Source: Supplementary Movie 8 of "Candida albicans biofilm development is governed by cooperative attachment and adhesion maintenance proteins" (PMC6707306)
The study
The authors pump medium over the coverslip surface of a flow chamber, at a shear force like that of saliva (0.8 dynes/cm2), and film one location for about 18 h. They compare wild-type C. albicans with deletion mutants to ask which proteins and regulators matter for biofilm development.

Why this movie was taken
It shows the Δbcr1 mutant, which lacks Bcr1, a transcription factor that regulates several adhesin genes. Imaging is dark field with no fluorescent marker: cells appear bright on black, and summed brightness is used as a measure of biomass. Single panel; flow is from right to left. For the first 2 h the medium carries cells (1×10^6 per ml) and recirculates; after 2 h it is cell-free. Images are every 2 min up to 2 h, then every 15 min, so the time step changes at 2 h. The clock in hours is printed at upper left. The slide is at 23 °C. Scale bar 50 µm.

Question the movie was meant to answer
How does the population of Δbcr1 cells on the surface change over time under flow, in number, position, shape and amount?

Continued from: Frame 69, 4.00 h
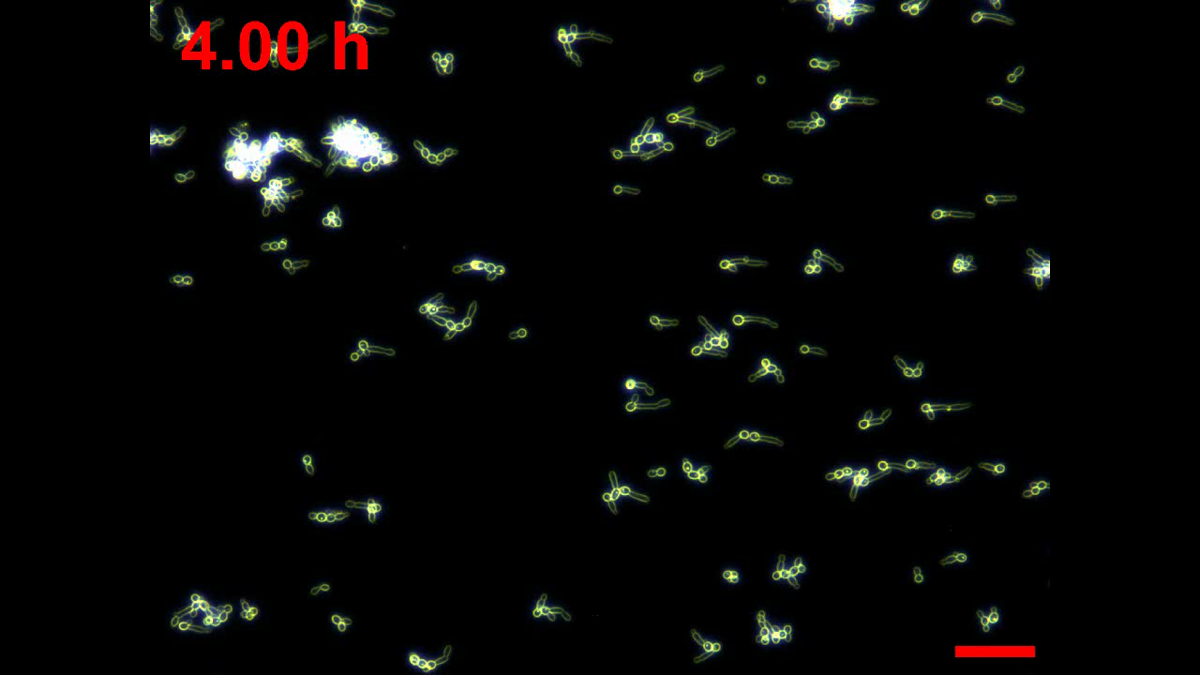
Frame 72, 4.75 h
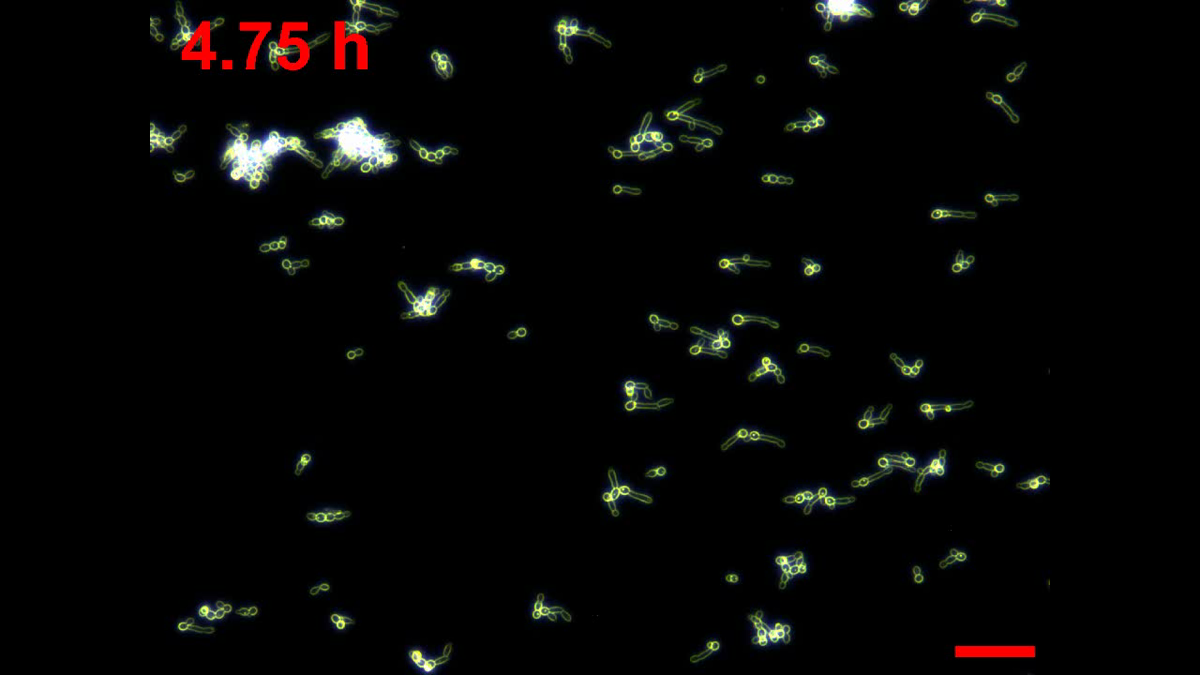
Shear keeps thinning the Δbcr1 layer, but more slowly: about seven of roughly 70 groups vanish in 45 minutes, against 14 in the previous interval, so the acceleration I described at 4.00 h has not continued. Losses still include small and large groups. The torn heap's lower lobe, which had held apart since 4.00 h, leaves whole after 4.50 h, as do a short chain without tubes nearby and a tubed group farther upstream.

Contacts often yield before they fail. The central chain folds downstream by 4.25 h and packs against its neighbour into one cluster by 4.50 h, while an upstream-side cluster slips roughly 20 µm after 4.50 h, leaving a tubed cell behind. Relodging can be brief: a small tubed group on the lower side appears at 4.50 h and is gone by 4.75 h.

The heaps bristle with more tubes as their dense cores thin or spread, and isolated cells lengthen theirs by about 3 µm. Groups that stay put again gain about 15% in covered area, enough to hold the fall in total cover to about 4%. Growth thus replaces much of what shear takes, but weak anchorage probably keeps it from adding biomass.

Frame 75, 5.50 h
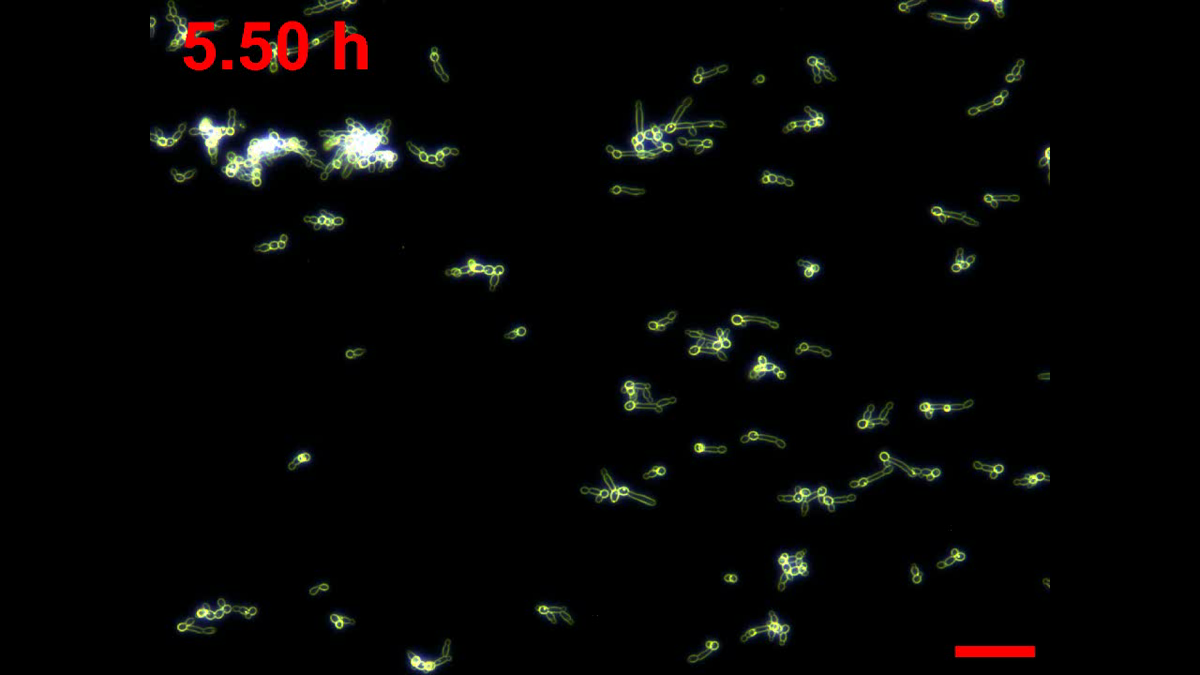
Shear keeps the Δbcr1 layer in net loss: about seven groups vanish in 45 minutes, much as in the previous interval, and growth replaces only part of them, so total cover falls by 6–8%. A dense heap far upstream leaves whole after 5.00 h, and a tube-bearing cluster below the clock heaps goes after 5.25 h. A chain on the lower downstream side peels in two steps, half by 5.00 h and the rest by 5.25 h.

The two large heaps rearrange between 5.00 and 5.25 h. Both lose bright core, and a clump appears about 20 µm downstream, torn from one or both. Tubes hold it loosely enough to slip.

One lower central tubed cell separates from its neighbour and swings its yeast body from upstream to downstream while its tube tip stays nearly still. This shows the tube-first pivot I had doubted; either end can evidently anchor. Such point contacts resist sliding but not rotation, and probably concentrate drag. Lone filament-bearing cells followed since 1.90 h have about doubled in length, from roughly 12 to 27 µm (about 4 µm per hour), so polarized growth is slow but sustained.

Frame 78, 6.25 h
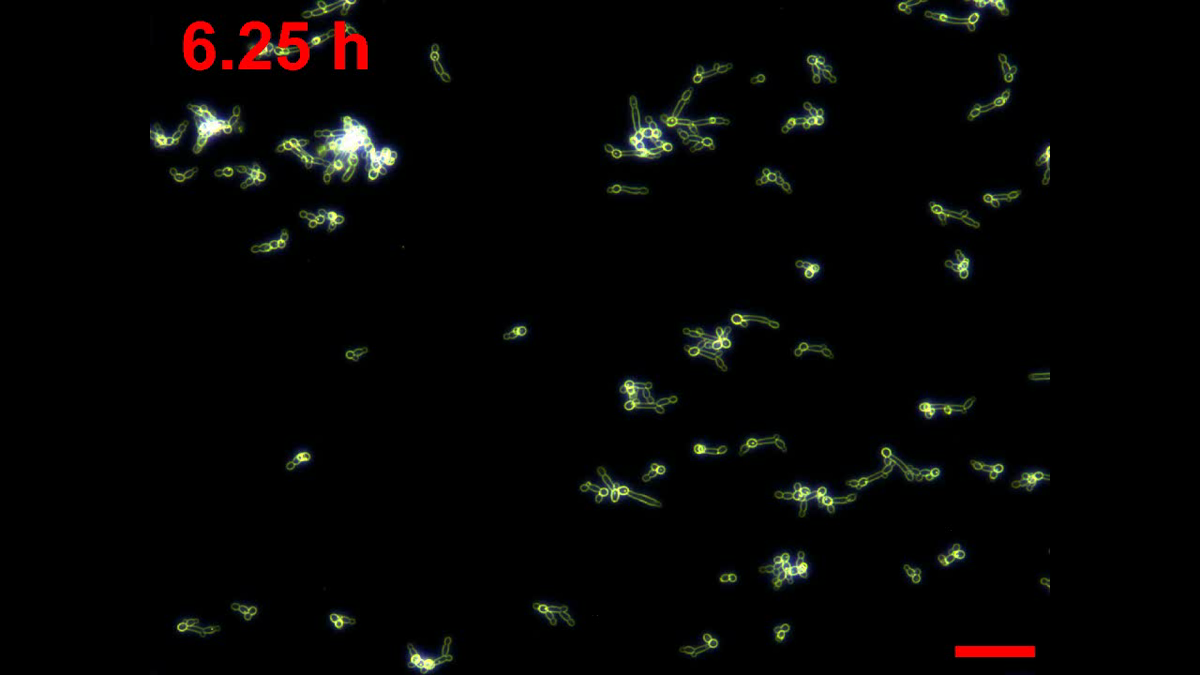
Detachment now strips the Δbcr1 layer's densest biomass. Brightness over the clock heaps falls by about a quarter, an underestimate because their cores saturate, while the rest of the field barely dims. The middle heap near the clock breaks away by 5.75 h, leaving a few cells beneath it and a chain on its upstream side. Only that small fraction was evidently held independently; the rest probably depended on cell–cell bonds. The largest heap keeps its place, but its core thins and its upstream shoulder folds away by 6.25 h.

Seven or eight groups also vanish whole, including a central clump by 5.75 h and, after 6.00 h, the branched central chain and the chain just upstream of the largest heap. Near the lower edge, one cluster shrinks to a pair by 6.00 h.

Survivors still grow: several filaments gain side buds or extensions, and groups that stay put gain nearly 20% in covered area, which explains why losing whole groups hardly dims the rest. Many are elongated cells pinched at their junctions, so my term "hyphal tubes" was too specific; many look pseudohyphal. Filamentation and budding persist, but without enough retention to offset loss.

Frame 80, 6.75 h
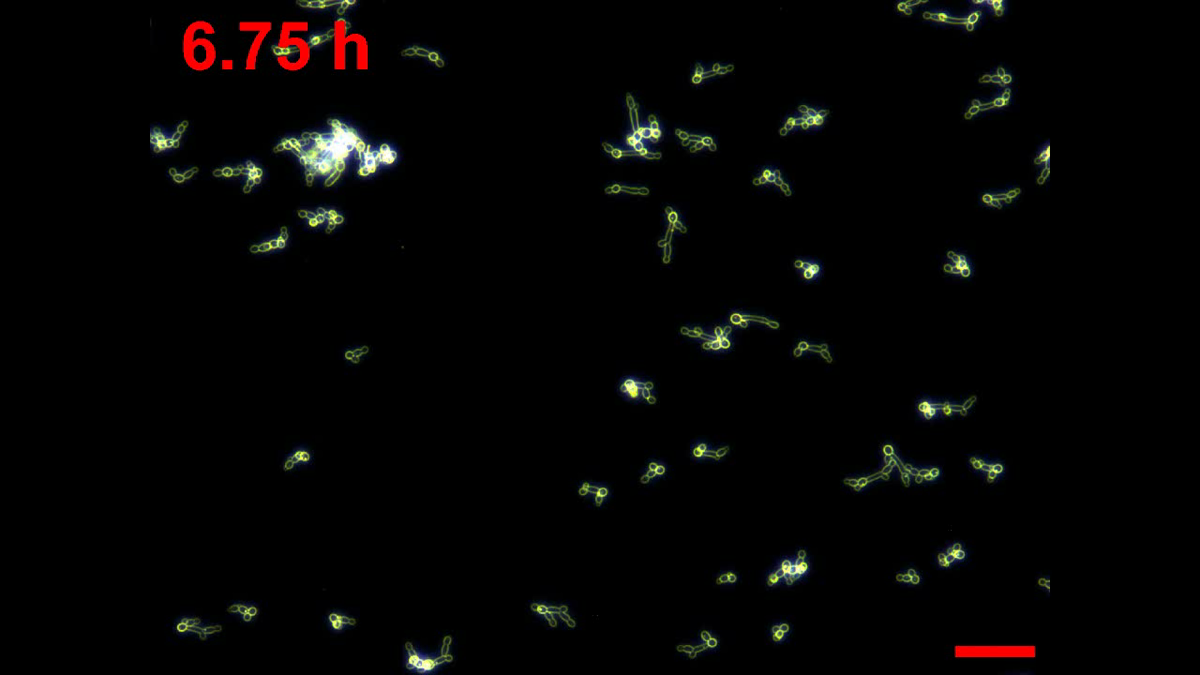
Shear again outpaces growth in the Δbcr1 layer, and loss speeds up: about ten of some 56 groups disappear in 30 minutes, against seven or eight in the previous 45. The dense clump downstream of the largest heap, torn from the heaps about an hour earlier and bristling with filaments, leaves whole after 6.50 h. An upstream cluster below centre also goes, along with several small groups.

Partial failure strips others. A branched group left of centre loses its long filament after 6.50 h, leaving about three cells, and two central clusters shrink. Filaments can thus be lost while nearby yeast cells hold.

Relodging continues: a filament-bearing group vanishes upstream by 6.50 h as one of similar shape appears about 180 µm directly downstream, where it then stays. The largest heap's dense core shifts or folds downstream after 6.50 h, possibly with captured cells, so its brightness there is not evidence of growth. A tubed cell near the clock swings into line with the flow, its yeast end upstream, while a few buds and filaments enlarge slightly.

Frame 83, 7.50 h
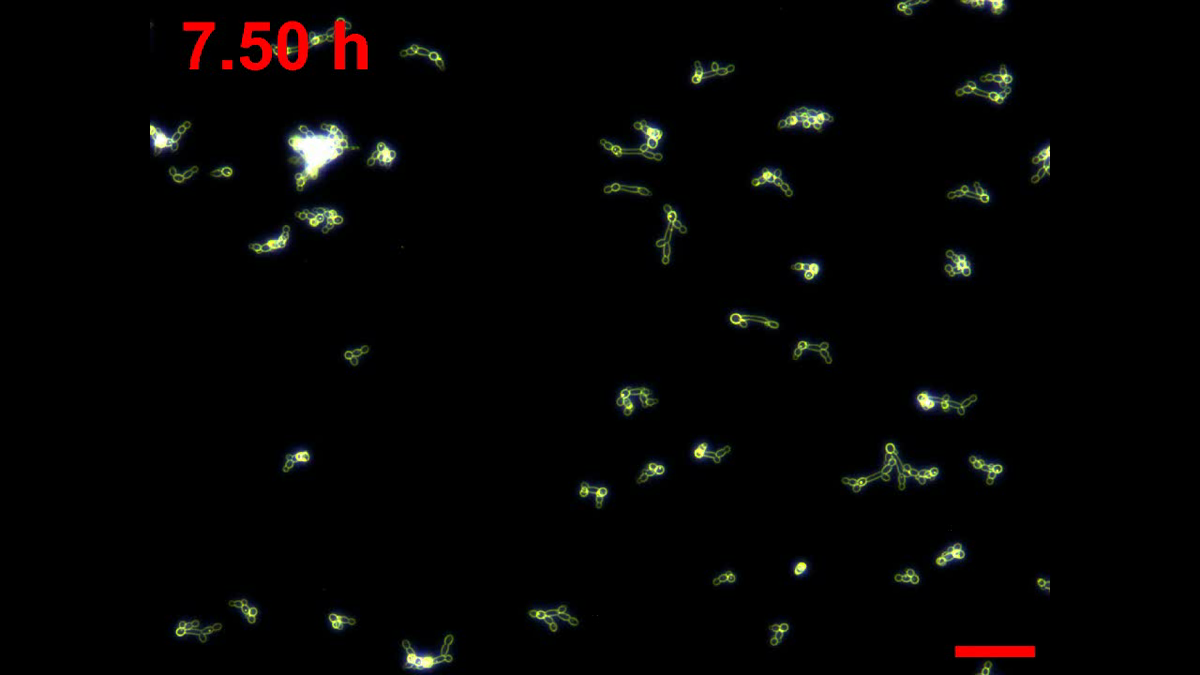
Shear keeps pruning the Δbcr1 layer, now mainly by tearing pieces from groups whose few anchored cells stay. About five of nearly 50 groups vanish whole, a slower rate than in the last interval. Meanwhile, the branched upper-centre group loses its long filament by 7.00 h. By 7.25 h a multicellular group downstream of the heap is down to one budded cell, a lower cluster is reduced to a compact remnant, and a central clump has opened into an arc. After 7.25 h a tubed cell in the centre holds its place as the neighbouring cluster leaves.

The largest heap breaks between 7.00 and 7.25 h: a small cluster stays upstream across a new gap, while the main mass folds into a compact triangle. Its brighter core probably reflects overlapping cells rather than growth.

An upper upstream filament pivots in steps without leaving, again showing contact that resists removal but permits rotation. Groups that stay put gain nearly 20% in covered area through buds and extensions, so total cover falls by less than a tenth and summed brightness by about 5%; growth nearly keeps pace but cannot restore what was lost.

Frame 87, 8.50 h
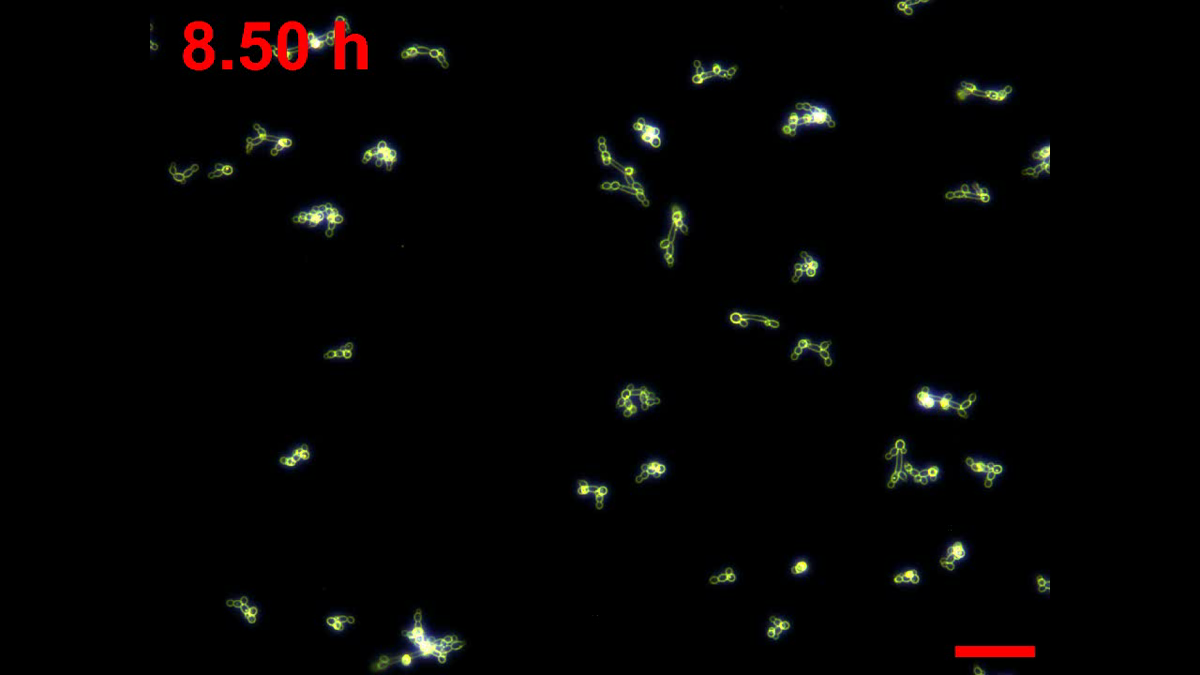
Shear removes the largest remaining store of Δbcr1 biomass in one step. Growth and stacking had raised summed brightness by about a tenth between 7.50 and 8.25 h, despite continuing losses. The big heap near the clock, then nearly a fifth of the total, disappears by 8.50 h, and brightness falls by about as much. At 8.25 h its downstream flank has blurred, probably because cells there were lifting or swaying before the whole mass let go. Nearly all of its footprint is bare, so few of its cells held the glass independently. A small branched group now trails downstream from the footprint's downstream edge; its upstream end lies within about 2 µm of a flank cell seen at 8.25 h, so it is probably a remnant held by that end, though a relodged fragment is possible. The adjacent chain leaves in the same interval, perhaps struck by the heap, while the cluster just upstream holds.

About nine of some 45 groups vanish in the hour, four of them between 8.00 and 8.25 h, again in a burst. The branched lower upstream group loses its downstream arm after 8.25 h. An upper central filament swings away from its clump and packs against the tubed cell below. Several survivors gain small buds, and the lowest cluster spreads and brightens, by capture or rearrangement as well as growth.

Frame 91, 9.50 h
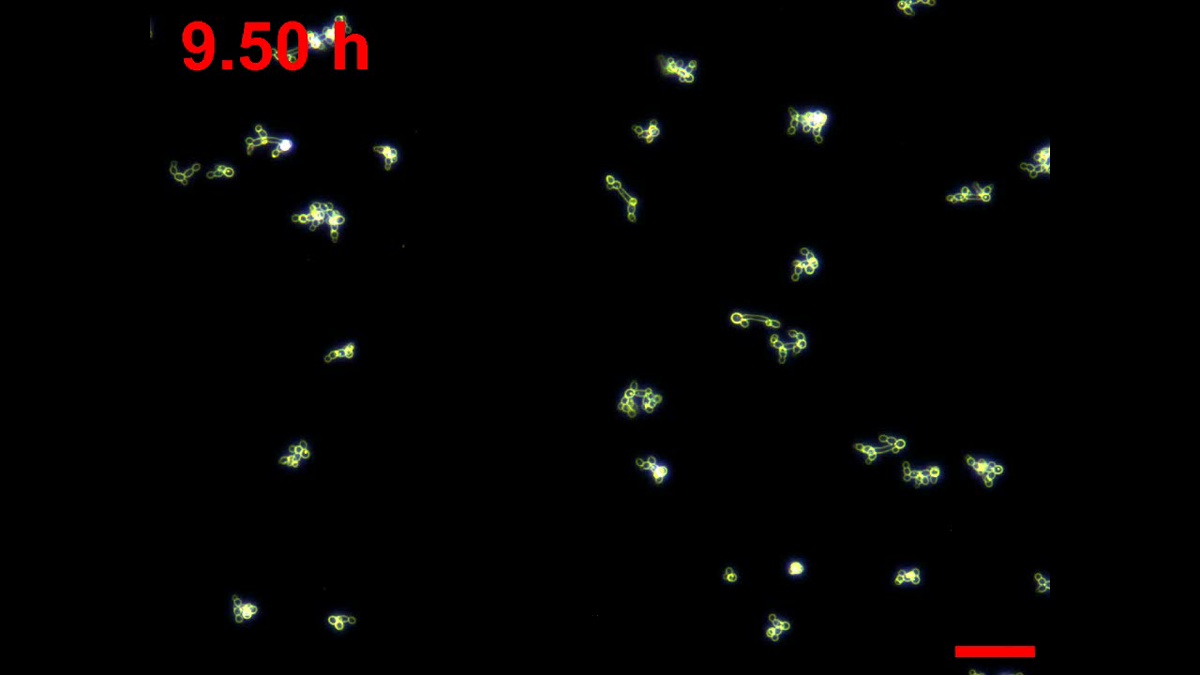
Shear still removes Δbcr1 cells faster than they grow, and taking out accumulated clumps remains its largest effect. About seven of nearly 40 groups vanish whole in the hour, but losses slow from three by 8.75 h to one in each of the last two 15-minute steps. The lowest cluster, which had recently spread and brightened, leaves entirely by 8.75 h, so its gain in biomass was not a gain in anchorage.

Others fail in part. The cluster just upstream of the clock heap's former site sheds most of its cells by 8.75 h, when the upstream tip of the branched group below it in the flow brightens, from a captured fragment or a tilted cell. The upper central filament peels away, leaving the tubed cell it had packed against.

By 9.00 h two groups swing downstream about ends that stay put. Survivors, including the central arc, visibly add or enlarge buds, so division persists while retention limits biomass.

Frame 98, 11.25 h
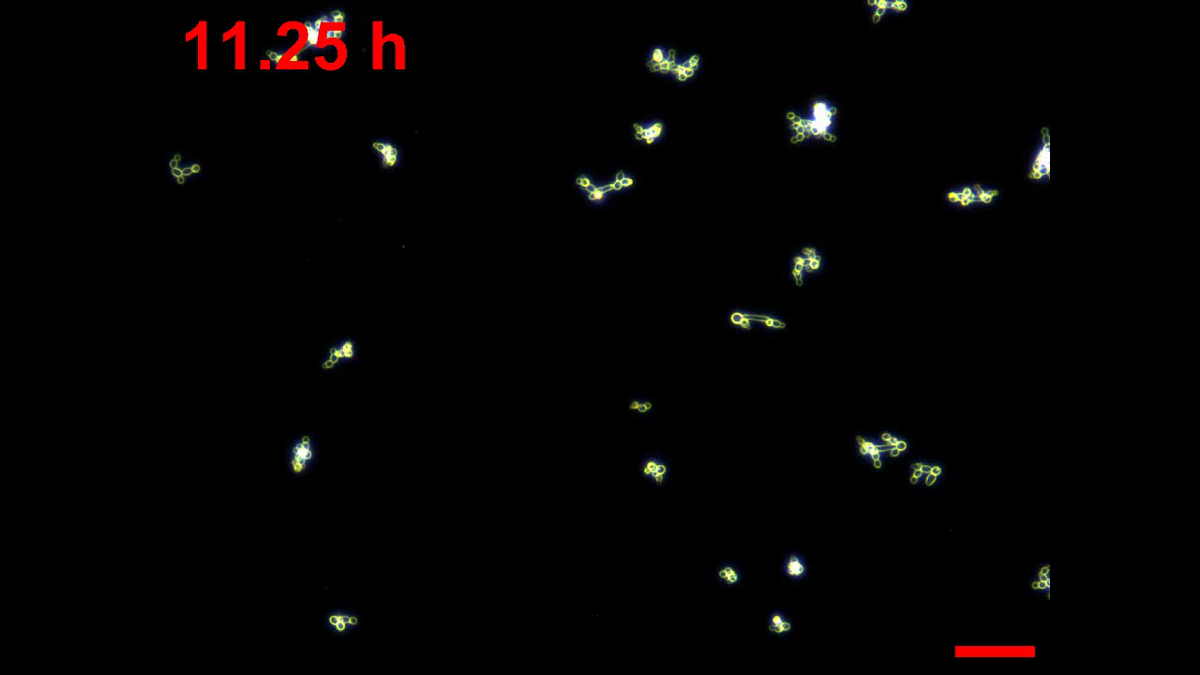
Shear is still clearing the Δbcr1 layer, cutting about 32 groups to 23 in 1.75 h, although survivors keep budding. Losses run throughout: the branched group below the clock leaves by 9.75 h and another small group by 10.50 h. The large cluster beside it shrinks by 10.50 h and is gone by 10.75 h, and three groups vanish together by 11.00 h.

Clumps often compact before they fail. The central arc folds into a dense mass by 10.00 h, then drops to about three small cells by 10.75 h, so most of its cells probably hung on those few anchors. A filament in the upper centre swings downstream about its upper end by 9.75 h and then holds in line with the flow, adding cells at both ends; that alignment may reduce its drag.

Growth is now plain: the lone budding yeast at lower centre becomes a small cluster. The bright upper heap enlarges too, but capture or stacking may contribute, so it may be accumulating another detachable mass.

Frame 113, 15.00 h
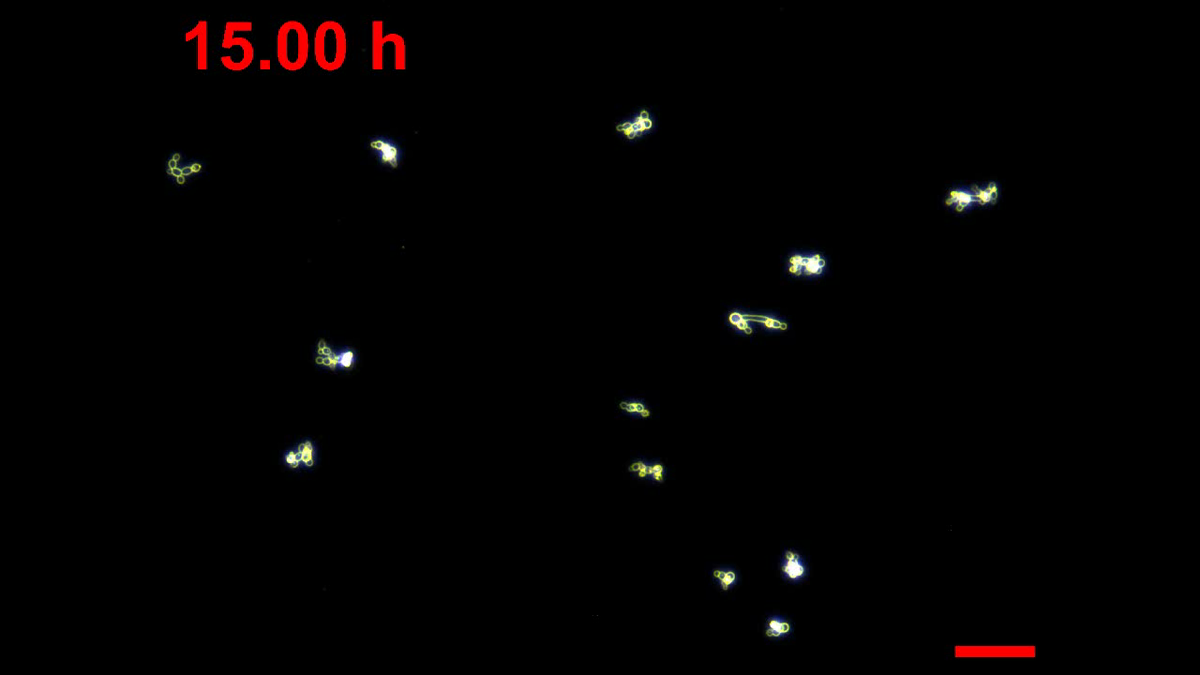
Shear has cut the Δbcr1 population from 23 groups to 13, but the losses are front-loaded: four groups go by 12.00 h, when summed brightness has already fallen by about 30%, two in each later stage to 14.50 h, and none after that. The upper-centre filament that had swung into line with the flow is the first to go, by 11.50 h, so alignment did not protect it for long. The bright upper heap leaves by 11.75 h, supporting my suspicion that it was another detachable mass. The heap behind the clock is stripped to a remnant by 12.00 h, which is gone by 13.75 h. The slowdown may mean that better-anchored groups remain, though fewer groups are also left to lose.

Survivors bud but spread little. The cluster left of centre gains cells and a bright, stacked head by 14.50 h, and the central arc's remnant adds a cell or two and pivots between 13.00 and 13.75 h. The long central filament holds almost unchanged, with only small buds. No new group is established on bare glass, so daughters probably stay on their parents, adding drag, or wash away.

